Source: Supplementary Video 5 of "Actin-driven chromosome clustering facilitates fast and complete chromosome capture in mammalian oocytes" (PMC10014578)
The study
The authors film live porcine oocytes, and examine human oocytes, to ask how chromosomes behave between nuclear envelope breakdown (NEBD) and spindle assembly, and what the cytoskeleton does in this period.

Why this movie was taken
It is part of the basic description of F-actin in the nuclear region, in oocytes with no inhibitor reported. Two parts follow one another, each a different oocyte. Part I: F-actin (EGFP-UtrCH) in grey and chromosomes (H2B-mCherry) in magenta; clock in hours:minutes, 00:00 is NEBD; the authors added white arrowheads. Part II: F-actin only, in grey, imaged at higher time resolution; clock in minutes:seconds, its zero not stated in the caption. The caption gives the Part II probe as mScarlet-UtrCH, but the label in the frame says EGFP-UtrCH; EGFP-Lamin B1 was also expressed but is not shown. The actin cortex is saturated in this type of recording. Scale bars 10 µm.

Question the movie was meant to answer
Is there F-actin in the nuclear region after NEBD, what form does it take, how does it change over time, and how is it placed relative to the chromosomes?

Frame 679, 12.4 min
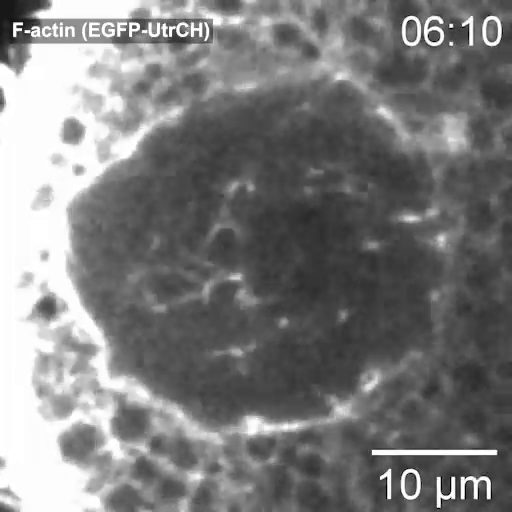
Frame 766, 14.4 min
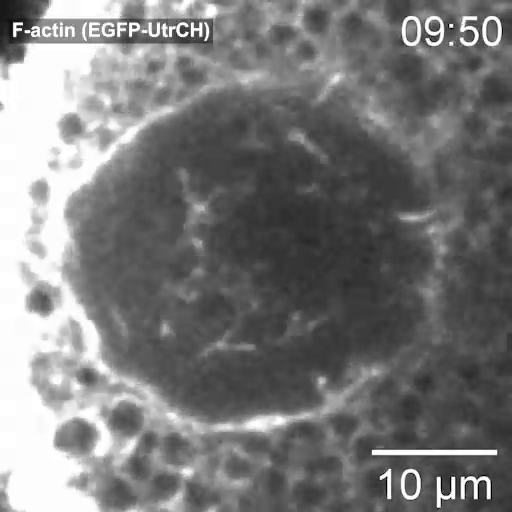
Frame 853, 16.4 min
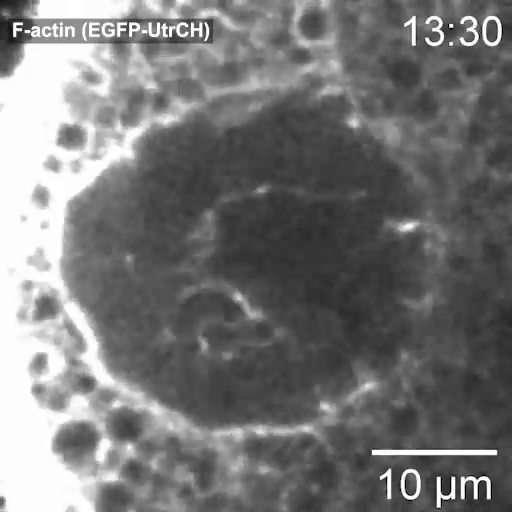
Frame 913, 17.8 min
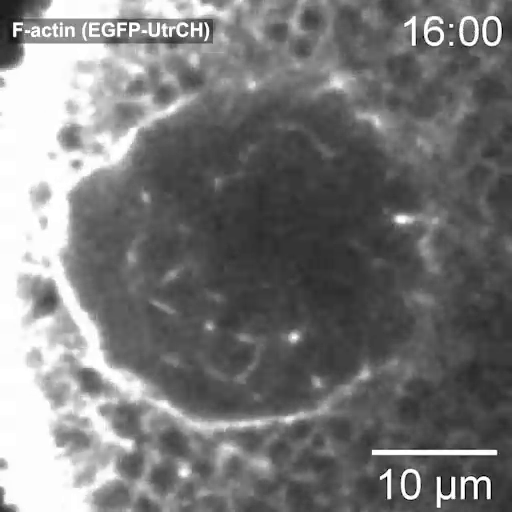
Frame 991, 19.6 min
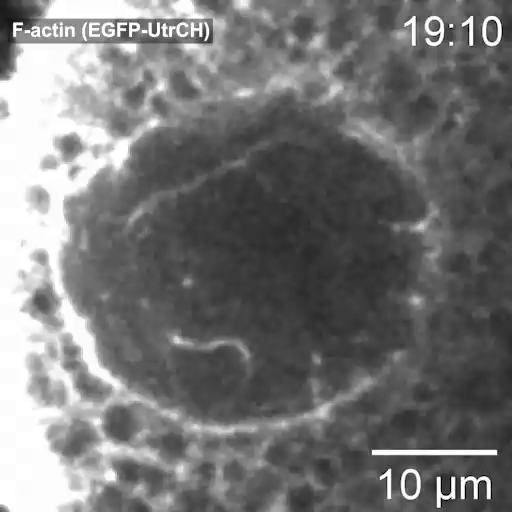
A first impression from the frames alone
Cables drift inward, stop at the edge of a growing cable-free zone, and later frame it. From about 05:00 to 16:00 UtrCH cables drift inward but hardly enter a dim zone that widens from about 8 to about 15 µm. Once the zone is wide, the inward drift stops and cables lie along its edge. A network contracting freely should collapse to a point, so something probably resists or excludes it. Candidates are the gathered chromosomes, a young microtubule mass or a gel-like nucleoplasm. The zone grows wider than the 9 µm chromosome mass of Part I, so chromosomes alone may not fill it. Alternatives are cables moving to other planes, or a central sink where actin is disassembled.

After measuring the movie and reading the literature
Actin cables end up framing an empty core
In one pig egg cell, filmed in one plane, actin cables become scarce in one off-centre region of the former nucleus and after about ten minutes stay out of it and lie around it; the gathered chromosomes inside the actin shell that the authors describe are the likeliest reason, but this was not tested because chromosomes are not shown.

What could not be tested comes first: Part II shows one oocyte in one plane without chromosomes or microtubules, so the cause of the empty region is inference. The finding repeats in 0 of 3 other movies opened because none shows a whole nucleus with this probe. 

In pig oocytes, actin cables form at the rim of the former nucleus and travel inwards, gathering chromosomes. In this oocyte a cable-free region does appear. It exceeds rotated-cable controls in 10 of 10 time windows and keeps its place after 12 min. The nuclear outline is largely stable. Inward drift, about 0.7 µm/min early, is still 0.5 at 14-16 min and indistinguishable from zero only in the last four minutes. Cables frame the region around 11:40-13:10. 

Several measurements limit the first reader's account. Growth in single frames is matched by mere thinning of cables in 6 of 7 windows. Some cable lies in the final region in 56 of 60 frames before 10 min, and in 8 of 60 after. The dim patch exists from the start, and its growth depends on the threshold. A dark centre is also seen in a published oocyte with almost no cables. 

Other measurements favour the first reader. From 5 to 10 min coverage in the region is already about one fifth of that in a mirrored disc, and after 14 min the background steps down across cables more than in controls. Something may therefore set an edge; these data do not say what. 

The simplest account, about even odds, is the authors' own: a shell of cables around gathered chromosomes, with migration until the cluster forms. In Part I, cables concentrate at the chromosome surface. Projected chromosome masses of 10-15 µm and an early central chromosome group make the size possible. Against it, chromosome masses shrink while this zone grows, and neither Part I nor the Fig. 7e control shows such a wide void. Glare with thinning, a gel or disassembly sink, early microtubules and a nucleolus remnant remain. 

The nearest paper is the source itself. Starfish nuclear actin and extract droplets with an exclusion zone are relatives. What is left as new is a description from one oocyte: a fixed cable-free region while inward drift fades, not plotted in the figures opened. Fast stacks of actin, chromosomes and microtubules, with and without nocodazole, would decide.

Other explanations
1) Geometry and cortical glare plus thinning, no body (about 20%). For: the patch is on the side away from the saturated cortex; a dark interior away from the cortex is seen in 1 formin-inhibited oocyte with almost no cables (Fig. 7e); thinning matches single-frame size in 6 of 7 windows. Against: fixed place, loss from one disc and not its mirror, and the late step at cables. 
2) Gel-like excluding medium or central sink of actin disassembly (about 13%). For: entry already rare from 5 min, late step at cables, fronts fading at the edge. Against: no measurement separates these; cables still cross until 10 min. 
3) Nucleolus remnant with chromatin (about 8%). For: a UtrCH-dark disc ringed by chromosomes at 0 min in Fig. 7e Snap-FH2; nucleolus labelled at NEBD in Video 2. Against: should not grow, and is gone by 10 min in that oocyte's panel. 
4) Young microtubule mass (about 9%). For: cage around the cluster at ~30 min and could stand off the chromosomes. Against: not seen at ~15 min in porcine oocytes; needs Part II to start late. 
Cables just above or below the plane: untested, not excluded.

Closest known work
Nearest: PMC10014578 (opened), same process; reports the shell around clustered chromosomes and migration until the cluster forms. Left as new: only the description that a fixed off-centre region becomes cable-free and dim while the measured inward drift fades, in 1 oocyte. 
PMC5788506 (opened, passages): starfish nuclear F-actin contracts homogeneously by disassembly, new filaments at the boundary; no excluded core in the passages read. 
PMC7173961 (opened, passages): myosin-driven actin in extract droplets surrounds an 'exclusion zone' made of aggregate; similar geometry, different system. 
PMC12719554 (opened; a commentary, original Hernandez study not opened): embryo nuclear actin contracts by disassembly after NEBD. 
PMC6080919 (search abstract only): actin patches on starfish chromosomes.

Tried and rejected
My first reading, that a barrier from 05:00 was ruled out, was too strong: the same counts show entry about five times rarer than in the mirror disc from 5 min, so it is withdrawn. The rim-step test is mixed: cable steps are equal to or below controls up to 14 min but above them in 3 of 3 later windows; the controls come from time-shifted frames, so it is not clean. Nuclear segmentation leaked and was replaced by a fixed ellipse. Fixed grey thresholds exaggerate dim-patch growth because the movie fades. Part I dimness within chromosomes is not used because of the overlay. The first Video 2 extent run failed; the rerun uses projections and a loose threshold, takes only the largest group, and later frames include spindle stages.

